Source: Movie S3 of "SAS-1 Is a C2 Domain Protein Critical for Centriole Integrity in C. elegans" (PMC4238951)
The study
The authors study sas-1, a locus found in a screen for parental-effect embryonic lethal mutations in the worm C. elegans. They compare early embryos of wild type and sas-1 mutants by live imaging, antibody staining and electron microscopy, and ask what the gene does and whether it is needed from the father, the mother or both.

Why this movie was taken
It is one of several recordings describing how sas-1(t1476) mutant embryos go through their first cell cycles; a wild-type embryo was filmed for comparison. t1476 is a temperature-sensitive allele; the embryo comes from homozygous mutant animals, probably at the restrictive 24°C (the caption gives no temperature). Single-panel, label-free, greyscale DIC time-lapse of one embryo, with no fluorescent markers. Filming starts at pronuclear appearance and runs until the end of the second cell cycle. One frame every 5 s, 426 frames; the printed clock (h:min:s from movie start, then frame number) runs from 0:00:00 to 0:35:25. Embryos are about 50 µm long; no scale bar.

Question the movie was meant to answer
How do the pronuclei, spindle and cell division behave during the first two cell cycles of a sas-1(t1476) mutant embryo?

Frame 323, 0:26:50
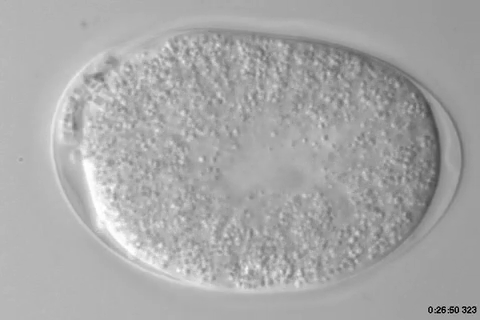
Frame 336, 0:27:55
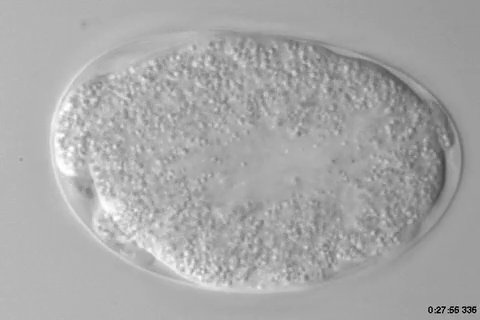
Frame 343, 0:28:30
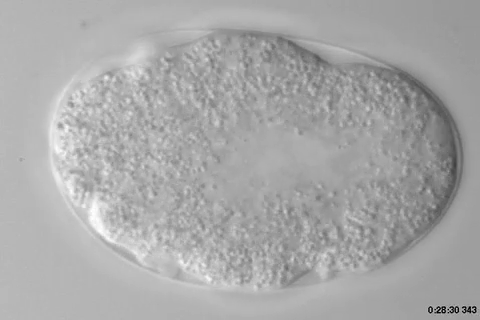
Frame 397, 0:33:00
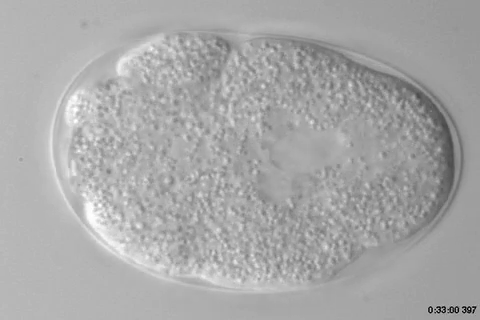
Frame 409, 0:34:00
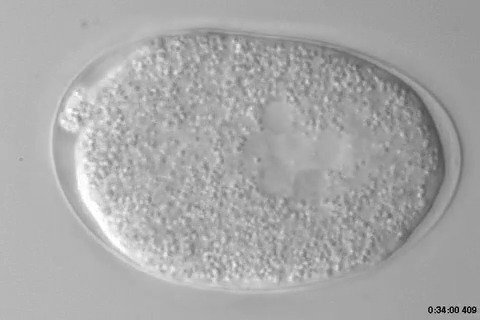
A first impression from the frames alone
A posterior arm of the second clear zone reaches into the neck made by the paired posterior furrows. Seen: the clear zone exceeds 20 µm in length and a posterior arm extends between the two furrows at about three quarters of embryo length (frames 353-377), before being drawn back. The first mitosis gave no such lengthwise arm. Inference: the second array may have more than one pole, with one near the posterior lobe and the furrows forming between poles. If so, the second spindle differs from the first and a purely monopolar reading is too simple. Squeezing of clear cytoplasm by the furrows is the main alternative.

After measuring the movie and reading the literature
Clear zone stretches; second spindle pole remains undecided
In one mutant worm embryo the granule-free zone of the second failed division stretches backwards before the surface pinches deeply, but label-free images cannot tell whether a second spindle pole, cell shape change, or ordinary end-of-division changes cause it.

Pole number cannot be settled from this movie: it is one DIC plane with no tubulin or centrosome marker. What can be checked is shape and timing, in 1 embryo.

In the second mitosis the yolk-free zone that marks the spindle region becomes long and narrow. Its long axis grows from about 15-19 µm (frames 308-332) to 23-24 µm (350-354), and its posterior end lies in the neck between two furrows before drawing back slightly. That part of the finding holds.

Does the arm come before the furrows? It comes before the notch: the tip is at x=376-381 px by frames 334-336, while a notch is clear only at 342-345. But the flanks first flatten at 334-336 too, and the advance strictly before that, between two focus or decoding steps, is only 7 px, within scatter. The posterior cortex also moves outwards then. Shape change may therefore contribute from the start.

The contrast with the first mitosis is overstated. That clear zone also lengthened, to about 20 µm, turned lengthwise, and reached the same posterior position. The second is narrower rather than uniquely long.

Is there a second pole? I mapped where granule streaks converge. The map finds two foci in bipolar S2 and S7 (4 of 4 windows), three in tripolar S4 (1 of 1) and one in monopolar S2 (4 of 4). In this embryo the strongest focus stays central in 7 of 7 windows before frame 336. Against one pole, a weaker peak near the arm occurs in 3 of those 7 and an arm peak in 7 of 7 later windows. Against reading these as a pole, interphase windows give peaks as strong, S7's first mitosis gives extra foci in 2 of 3 windows, and this embryo's first mitosis gives several in 9 of 9. Wild type shows both poles in 5 of 6. The test thus leaves a weak pole open.

Much of the arm later becomes re-forming nuclei, which gather into one rosette. This fits scattered chromatin around one array, though it does not locate a pole.

The authors caption the movie as monopolar in the second cycle. They also show that sas-1 embryos can split off MTOCs without centriole marker and have MTOCs without centriolar signal. The nearest outside paper opened, PMC9799973, links misplaced furrows to aster position in other worm embryos. What is new is only a description of one clear-zone shape.

Verdict: stretch confirmed, strict arm-before-furrow order only relative to the notch, second pole undecided (about 18%). Fig. S1, Fig. 3, Fig. S7 and full Methods were not opened. Tubulin plus SPD-5 z-stacks would decide.

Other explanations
A. Squeezing or whole-cell shape change, about 25%. For: the main lengthening (frame 334 on) coincides with first flank flattening and with the posterior cortex moving outwards; further narrowing as furrows deepen. Against: the tip is already at 376-381 px before a notch exists.
B. A second weak, late or centriole-free MTOC in the arm or out of the focal plane, about 20%. For: arm peak in 3 of 7 early and 7 of 7 late windows; the paper shows MTOC splitting and unequal or acentriolar MTOCs in this mutant. Against: weaker than poles in S2 and S7 bipolar controls early; late peaks coincide with furrows and nuclei; nulls reach similar strength; compact final rosette; authors scored monopolar.
C. Focus or decoding steps as sole cause, about 10%. For: steps at frames 314 and 338 alter granularity. Against: lengthening at 334-336 and 340-352 lies away from the steps.

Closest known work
PMC4238951 (opened by keyword; figures): same movie, called monopolar, and extra or acentriolar MTOCs known in this mutant. Differs: clear-zone shape not described in the passages read.
PMC9799973 (opened by keyword): nearest outside paper. In C. elegans zygotes furrow position anti-correlates with asters, and posteriorly placed spindles give ectopic anterior plus midzone-linked furrows. Same: misplaced paired furrows. Differs: first cycle, zyg-9 and other perturbations, not monopolar.
PMC7401816 and PMC9016623: abstracts only; aster-based furrow placement in general.
Left as new: only the description of one narrow clear zone reaching into the furrow neck in a second-cycle mitosis scored as monopolar; mechanism untested.

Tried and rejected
Wide-ring (35-85 px) radial map: dominated by the cell edge and merges close foci. Late arm foci as proof of a pole: rejected, since interphase and S7 first-mitosis windows give comparable peaks. The same map as proof of a single pole: also rejected, because 5 of 7 early windows have more than one peak and it fails in this embryo's first mitosis. Automatic furrow and cortex outline: failed. The first mitosis's multiple foci were not read as poles, but I could not show they are spurious.

